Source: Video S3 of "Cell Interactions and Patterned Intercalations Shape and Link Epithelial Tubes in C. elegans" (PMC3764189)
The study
The authors use live imaging and 3D reconstruction of Caenorhabditis elegans embryos to study how the pharynx, valve and intestine form and join into one digestive tract.

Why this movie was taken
It follows four related cells in a wild-type embryo, the pm8 family: pm8 (a pharyngeal muscle cell next to the valve), two other muscle cells (pm3DL, pm4L) and a marginal cell (mc3L). A lin-12 enhancer drives a membrane reporter (mCherry::CAAX) and a nuclear reporter (HIS-GFP) in these cells. Frames are 3D surface renderings of confocal Z stacks; the colours appear to be added for identification. pm8 is labelled and green; in the first frame its relatives are cyan and magenta, and brackets show lineage; in the last they are grey. The dashed line is the midline (future lumen axis). The related figure is a left sagittal view, but the rendering may be rotated. Single panel; the last frame's printed clock reads 48 min. Frame interval and scale are not given.

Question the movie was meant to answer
How do the shapes and positions of pm8 and its relatives, relative to each other and the midline, behave over time?

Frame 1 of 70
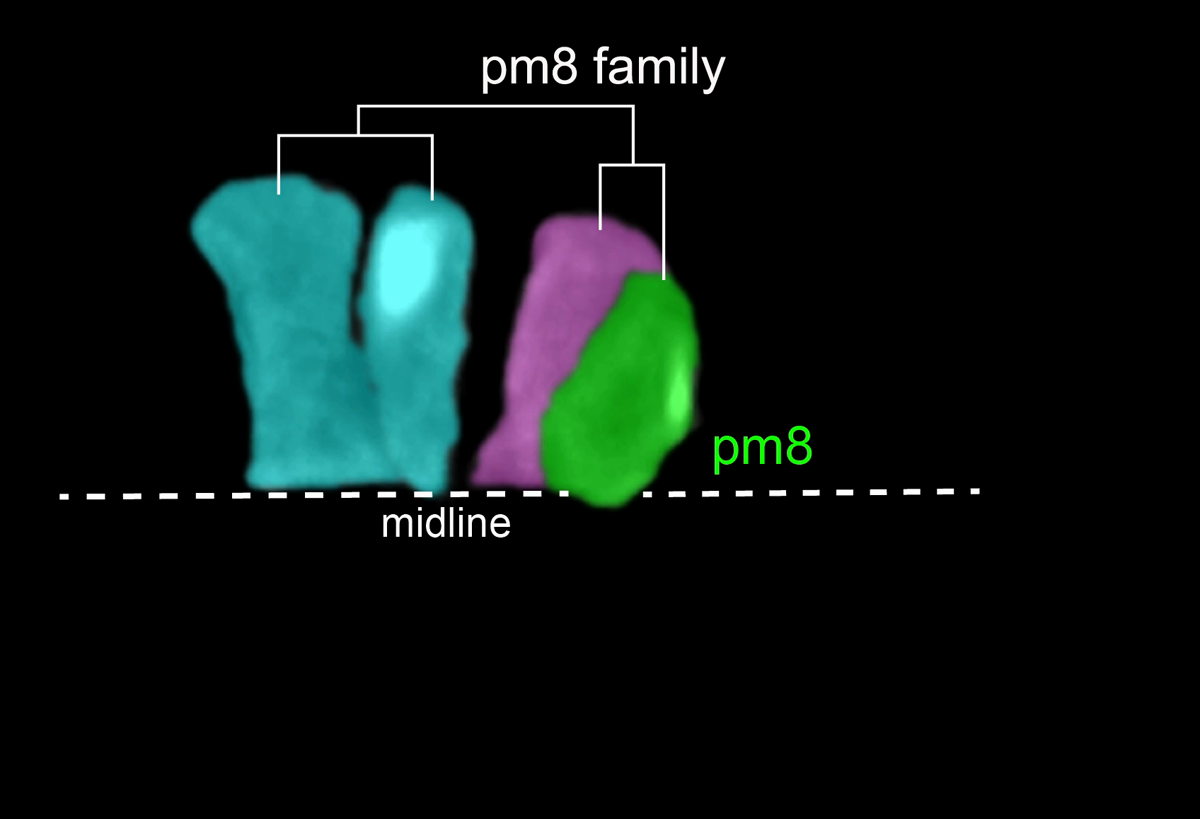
The pharynx of the *C. elegans* embryo is assembling from a primordium of polarising epithelial cells, and we are following four related cells within it. Known pharyngeal development passes through a cyst stage, in which polarised, wedge-shaped cells surround a central axis before rotating around it into their final places (PMC4817974); their apical surfaces face the midline where the lumen will open. pm8 is the most posterior pharyngeal muscle and adjoins the valve, which links to the intestine. From other work, pm8 ends up as a single ring-shaped cell encircling the lumen, whereas most pharyngeal cells are wedges occupying one sector. The movie asks how pm8 departs from its relatives to do this.

At this point the whole family lies on one side of the midline, probably dorsal-left, since other reconstructions of this primordium put pm8 on the left and, by the cyst stage, dorsally. The three relatives are elongated, and each reaches the midline with a narrow or broad foot, consistent with apical ends already anchored there. pm8 looks shorter and more ovoid from this side, lies against its sister at the presumed posterior end of the group, and just touches or barely overlaps the midline, though projection could account for that overlap. The sharp bright patches on pm8 and on one anterior cell sit at the surface, so they need not be nuclei. pm8 has not yet become a ring, and in this view its difference from the family is modest.

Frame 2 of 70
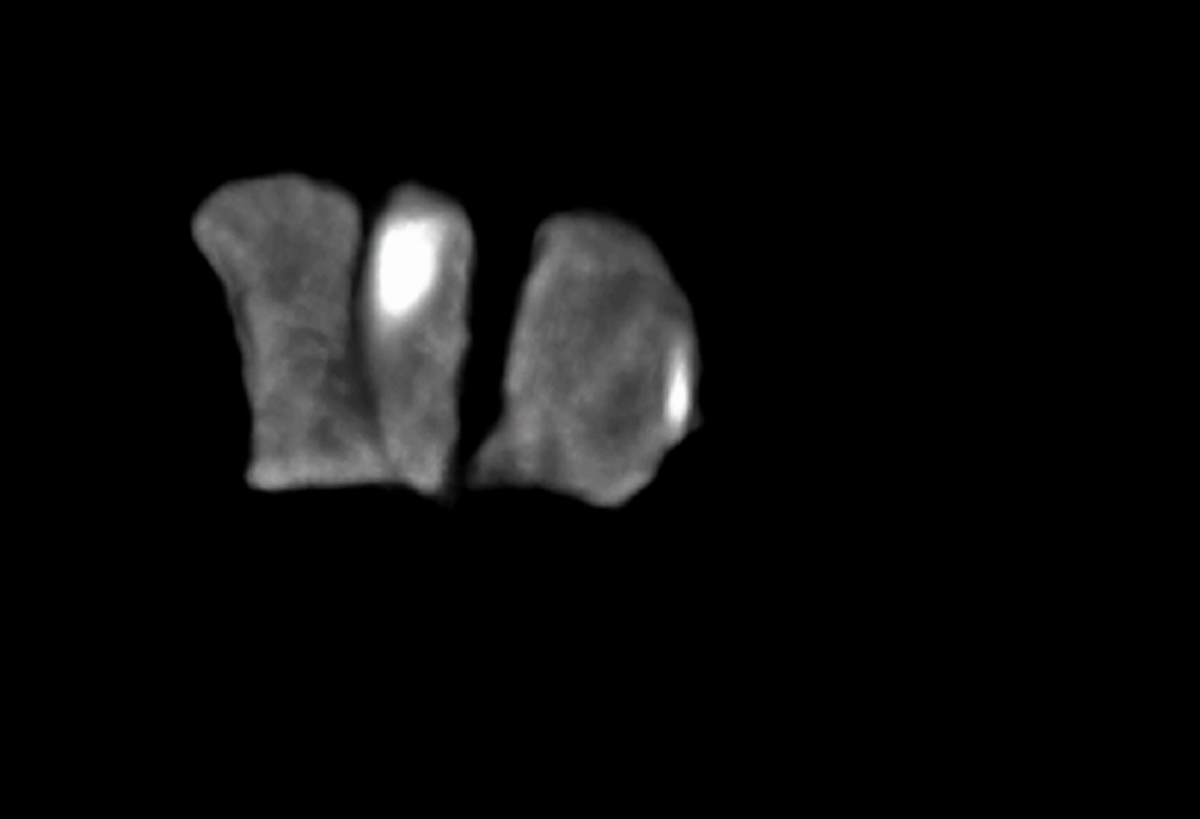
The four cells have not moved or changed shape; their outlines match the previous frame, so this is effectively the same moment without the identifying overlay. pm8 and its sister now read as almost one mass, with only a faint boundary, which suggests close apposition, although overlap in the projection would also blur the border. Their shared outline still meets the midline through the sister's tapered foot and pm8's rounded end.

The mCherry::CAAX signal is somewhat brighter along the midline-facing ends of the two more anterior cells and at pm8's tip. That would fit membrane concentrated at apical surfaces, but this reporter does not mark polarity. One anterior cell carries a sharp-edged bright patch well away from the midline; it is as flat as a surface and should not be taken as the position of the nucleus. The dark space between the two sister pairs is probably occupied by pharyngeal cells that do not express the lin-12 reporter.

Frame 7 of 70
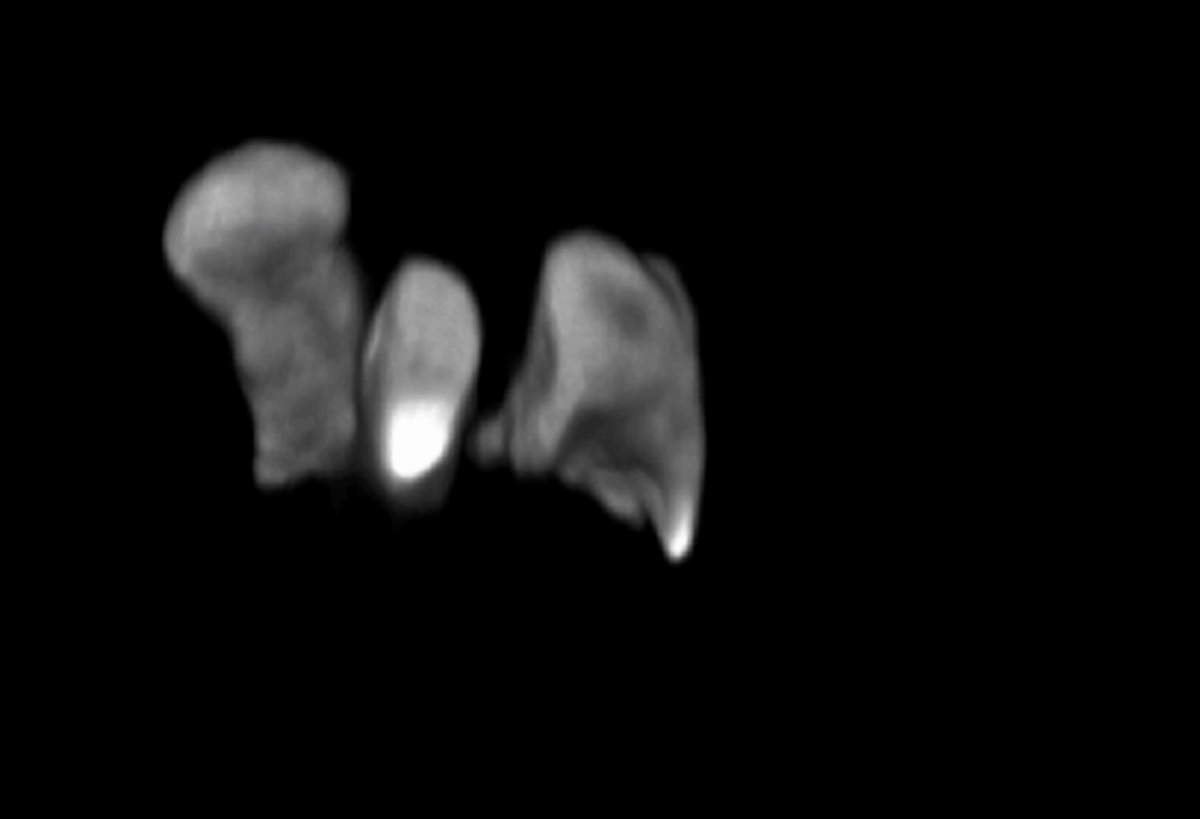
The cells probably did not move here: the reconstruction is being turned about the anterior–posterior axis, so we see the same family from another angle. All four cells shift smoothly together, keeping their order along that axis, while the bright patches on pm8 and an anterior cell slide the same way; four cells migrating in such unison is much less likely. pm8's apparent descent past the midline, with a bright patch at its tip, should therefore not be read as growth across it.

The turn does show the cells' depth. The more anterior cells have bulky, rounded outer ends, presumably basal, on narrower bodies running inward, as expected of wedge-shaped epithelial cells packed around a future lumen. The pair containing pm8 is less compact than it looked, with a recess between the sister's lobe and a thin posterior edge carrying the bright patch. That patch lies toward one lateral side, so its distance from the midline depends on the viewing angle.

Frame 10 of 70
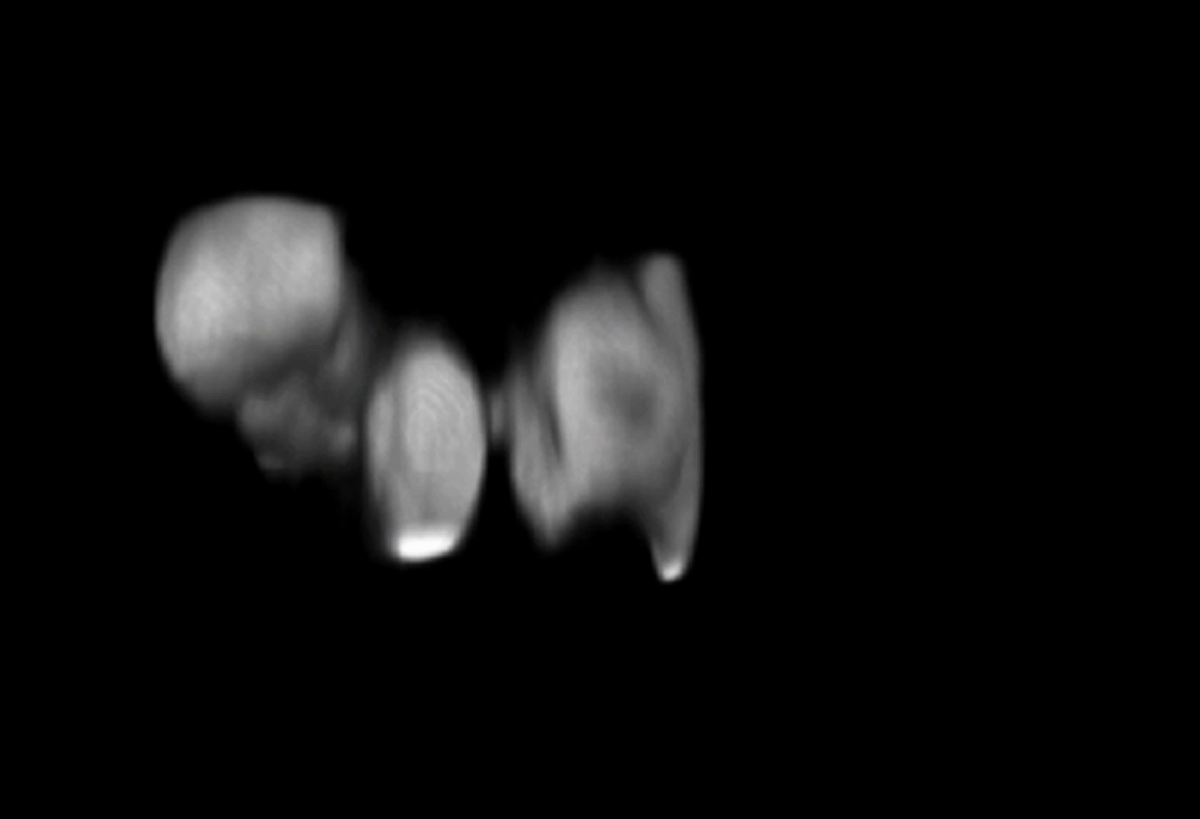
The family is probably still at the same developmental moment, with the turn of the reconstruction continuing: the cells keep their order along the anterior–posterior axis while their outer ends swing smoothly toward us and their inner parts foreshorten. The most anterior cell now shows mainly its broad, probably basal end, with the narrower inward stalk mostly hidden behind it. This supports the wedge shape.

The view also separates the posterior pair better. What is probably pm8 appears as a thin band behind its bulkier sister, reaching past her on both sides. pm8 may thus already be flattened along the axis and spread across it, a shape that could favour later wrapping around the lumen, though no wrapping is visible.

The anterior cell's bright patch narrows to a strip, as a flat face does when it turns edge-on. It is probably a place where the labelled volume was cut, so the true cell edge may lie beyond; a nucleus would stay rounded from every side.

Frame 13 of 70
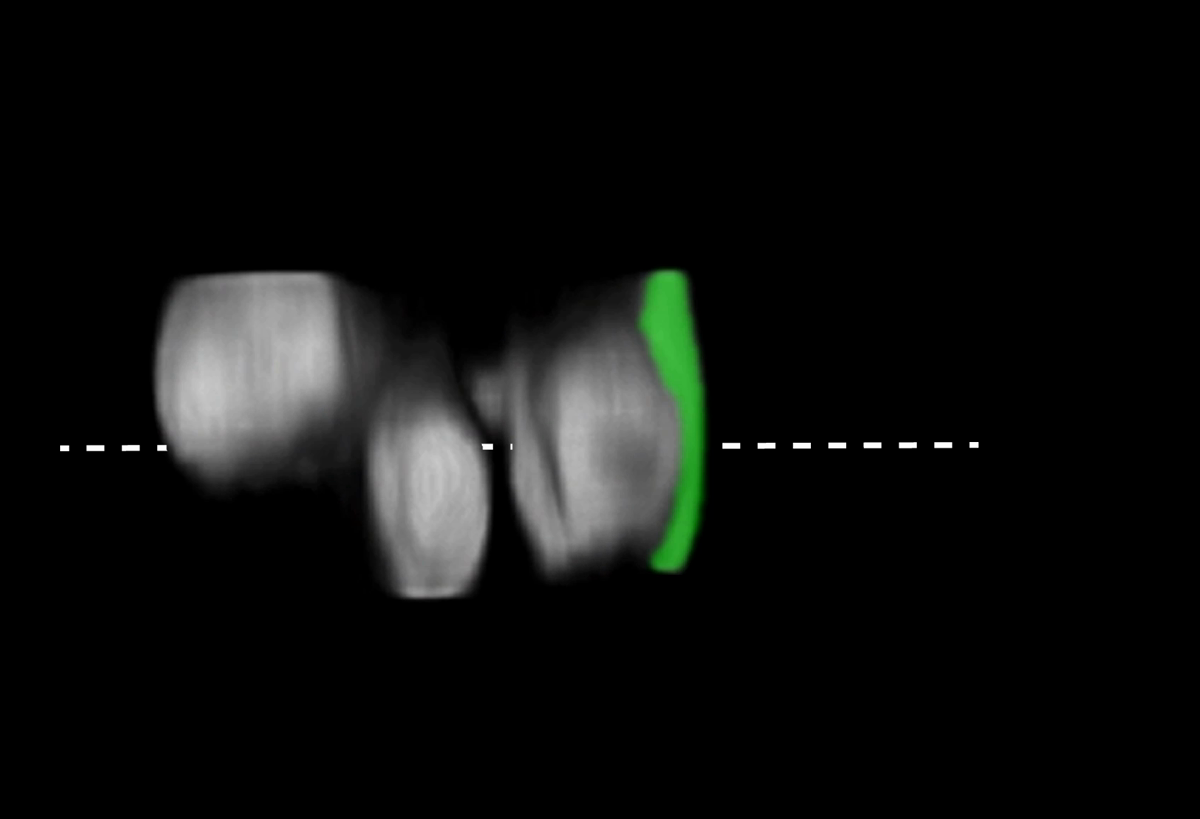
Pm8 already lies as a transverse plate across the line of the future lumen, while still in its starting position on the outer, probably dorsal-left, side of it. The turn of the reconstruction ends here, looking down on the family's outer ends, and the restored overlay confirms that the thin posterior band is pm8. It bows around the back of its bulkier sister and extends to both sides of the midline, with about two thirds of its visible area on its broader side. This breadth was hidden in the lateral view. In another recording of this family a thin transverse posterior cell lies against the marginal cell mc3DL, so the sister is probably mc3DL.

The two more anterior cells are instead offset to opposite sides, each with a bulky, probably basal end facing us. pm8's reach may prepare it to wrap the lumen, but crossing the midline in this projection does not mean encircling it: no arm on the opposite side of the lumen is visible.

The bright patches collapse to flat edges as they turn side-on. The far ends of pm8 and the most anterior cell also stop flat at the same depth, so both were probably cut there and pm8's full width may be underestimated.

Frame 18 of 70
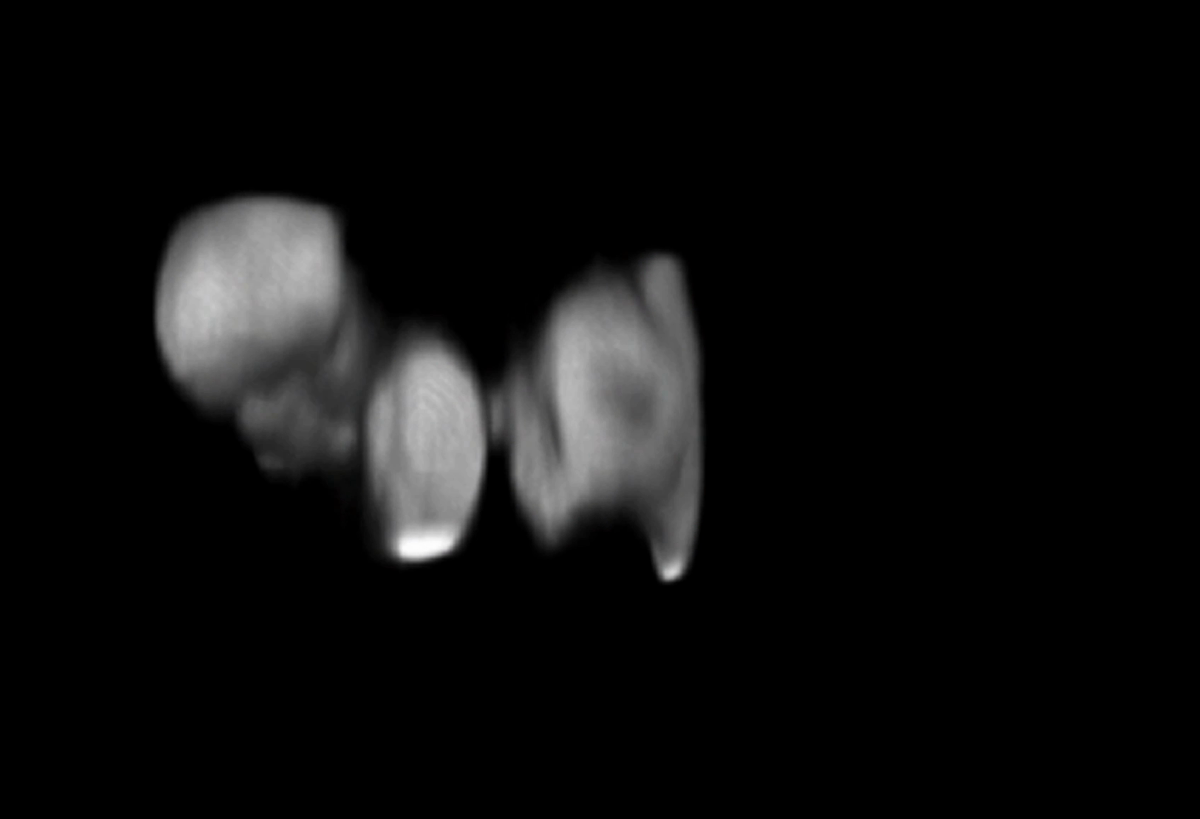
The family is still at the same stage. After a pause, the reconstruction turns back toward the side view and passes through the same views in reverse: every cell keeps its place along the anterior–posterior axis, while inner parts hidden before come out together. pm8's longer-looking tip is therefore not growth.

The turn shows how differently the cells reach inward. The most anterior cell has a bulky, probably basal body with a thin, irregular extension beneath it, as expected of a wedge-shaped cell tapering toward the future lumen. pm8 instead stays a thin plate behind its sister, and one end tapers beyond her on one lateral side, leaving a recess between them. No ventral arm is visible.

The bright patches on pm8 and one anterior cell reopen together as flat faces, as cut surfaces would. The rounded dim area inside pm8's sister is a better candidate for a nucleus, if this rendering shows mainly the mCherry::CAAX signal.

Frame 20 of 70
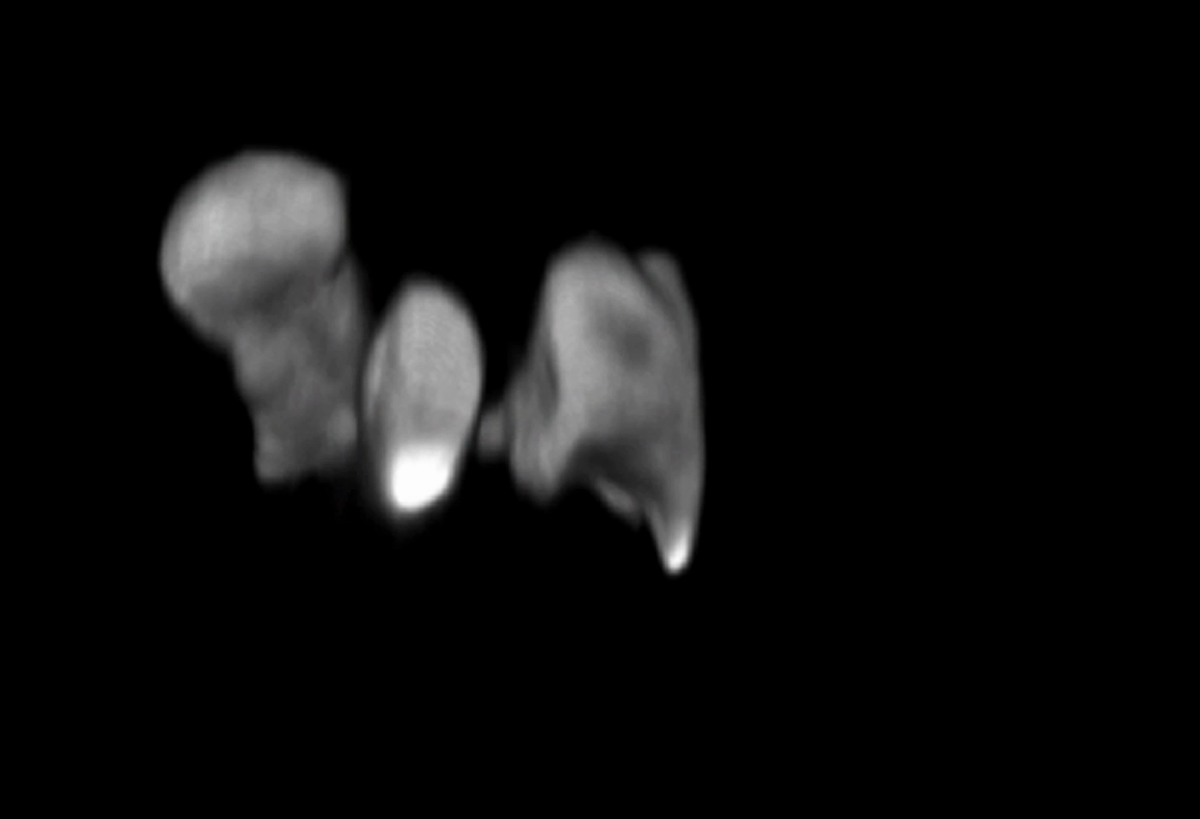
The family is probably still at one developmental moment, because the turn toward the side view explains the changes: outer ends swing one way while deeper parts slide the other, with no change in order along the axis. The most anterior cell now shows its build more fully, a bulky, presumably basal body on a long, thinner, uneven stalk running inward. That is the shape expected if it keeps an apical foothold near the future lumen while its bulk lies outside.

Both ends of pm8 barely shift while its sister's outer end swings clearly, so pm8 probably lies deeper, closer to the axis of the turn. A small flap also comes out from beneath the posterior pair, near pm8's tapered tip. It could be an inner part of pm8 or its sister's foot; without the overlay I cannot assign it, and its gradual uncovering argues against a new protrusion. pm8 still shows no clear wrapping.

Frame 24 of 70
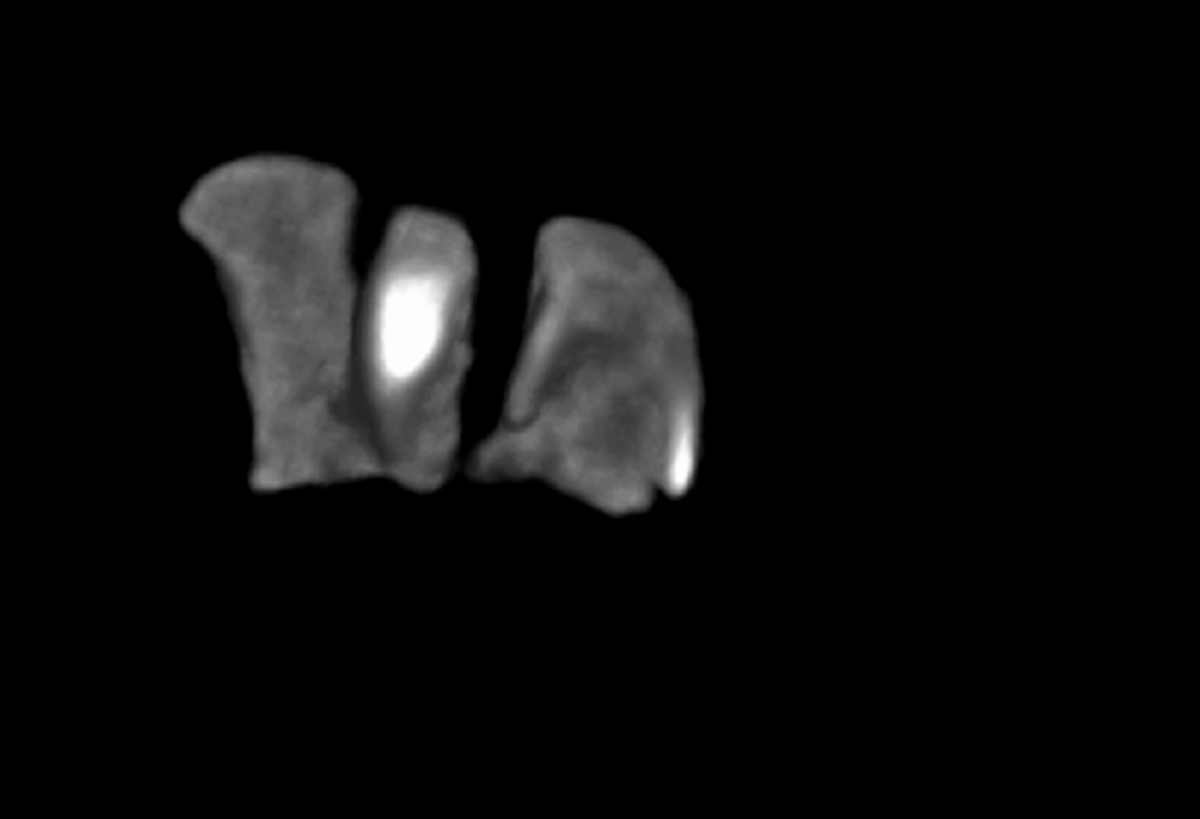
The family is still at the same moment, now back close to the side view, and the cells' inner ends line up along a common level. That alignment, with outer bodies of unequal height above it, is what polarised wedge cells would show if their apical feet were gathered at the future lumen while their basal ends spread outward. The two anterior cells seem to meet at their feet, perhaps as apical neighbours, although overlap in depth could look the same.

The small flap beneath the posterior pair opens steadily into a broad inner sheet, supporting uncovering over new protrusion. Its forward-pointing tip is probably the sister's tapered foot seen at the start, and its blunt lower end probably belongs to pm8. pm8's lateral tip shortens only as it swings round. The bright faces on pm8 and an anterior cell travel outward together, so both lie on the near lateral side. pm8 is spread out above the axis and reaches it with its inner end, but has not passed beyond it and shows no ring.

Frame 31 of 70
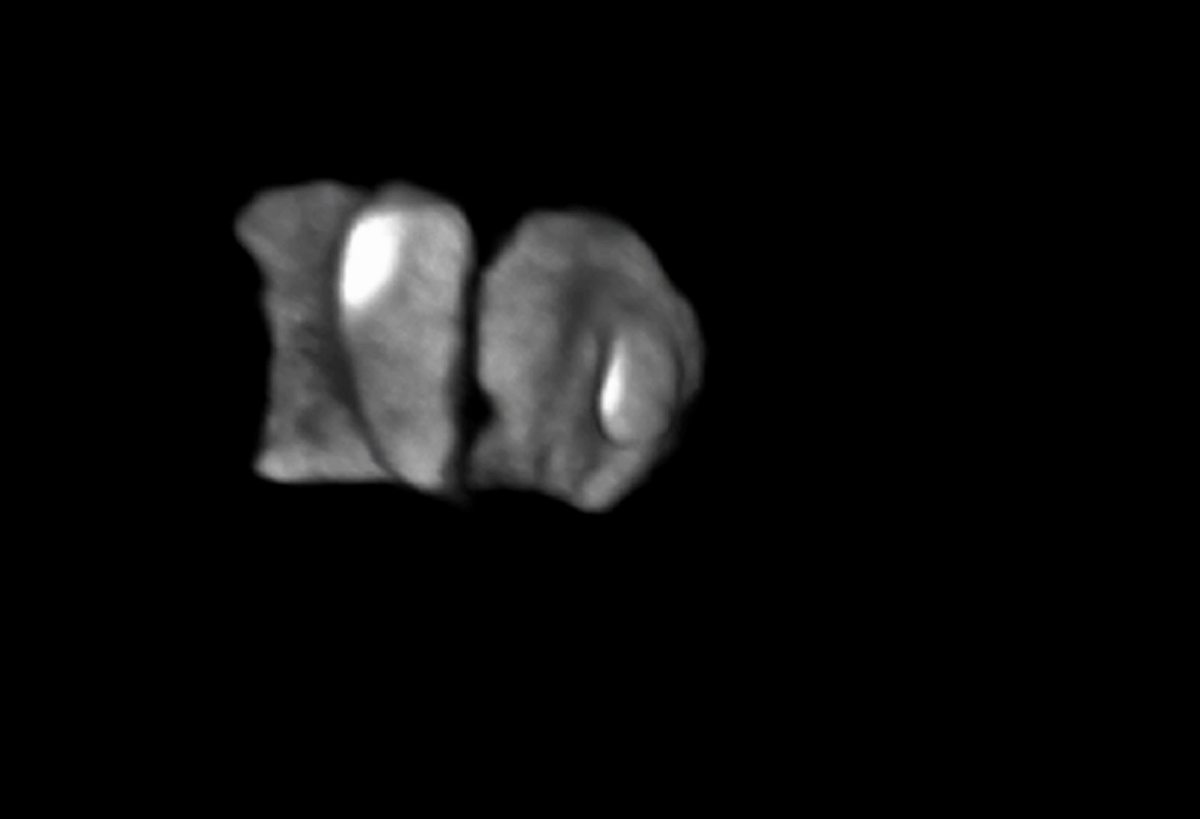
The family has probably not changed yet. The reconstruction finishes its turn to the side view, then begins turning about a second axis, showing the group obliquely from behind. The closing gap between the sister pairs should therefore not be read as cells converging: the most anterior cell foreshortens and slips behind its neighbour, while the bright faces on the near side slide forward.

This angle shows pm8 better. What is probably its lateral end stands out as a rounded lobe carrying the bright face, separated by a groove from the sister's larger body. Another rim emerges behind the lobe and runs toward the midline, probably part of pm8's posterior surface, so pm8 looks like a curved plate capping the back of the family. No opening or ventral arm is visible.

The nearer anterior cell still narrows inward from this new direction, and the inner ends stay roughly level, which supports wedge-shaped cells with apical feet gathered at the future lumen.

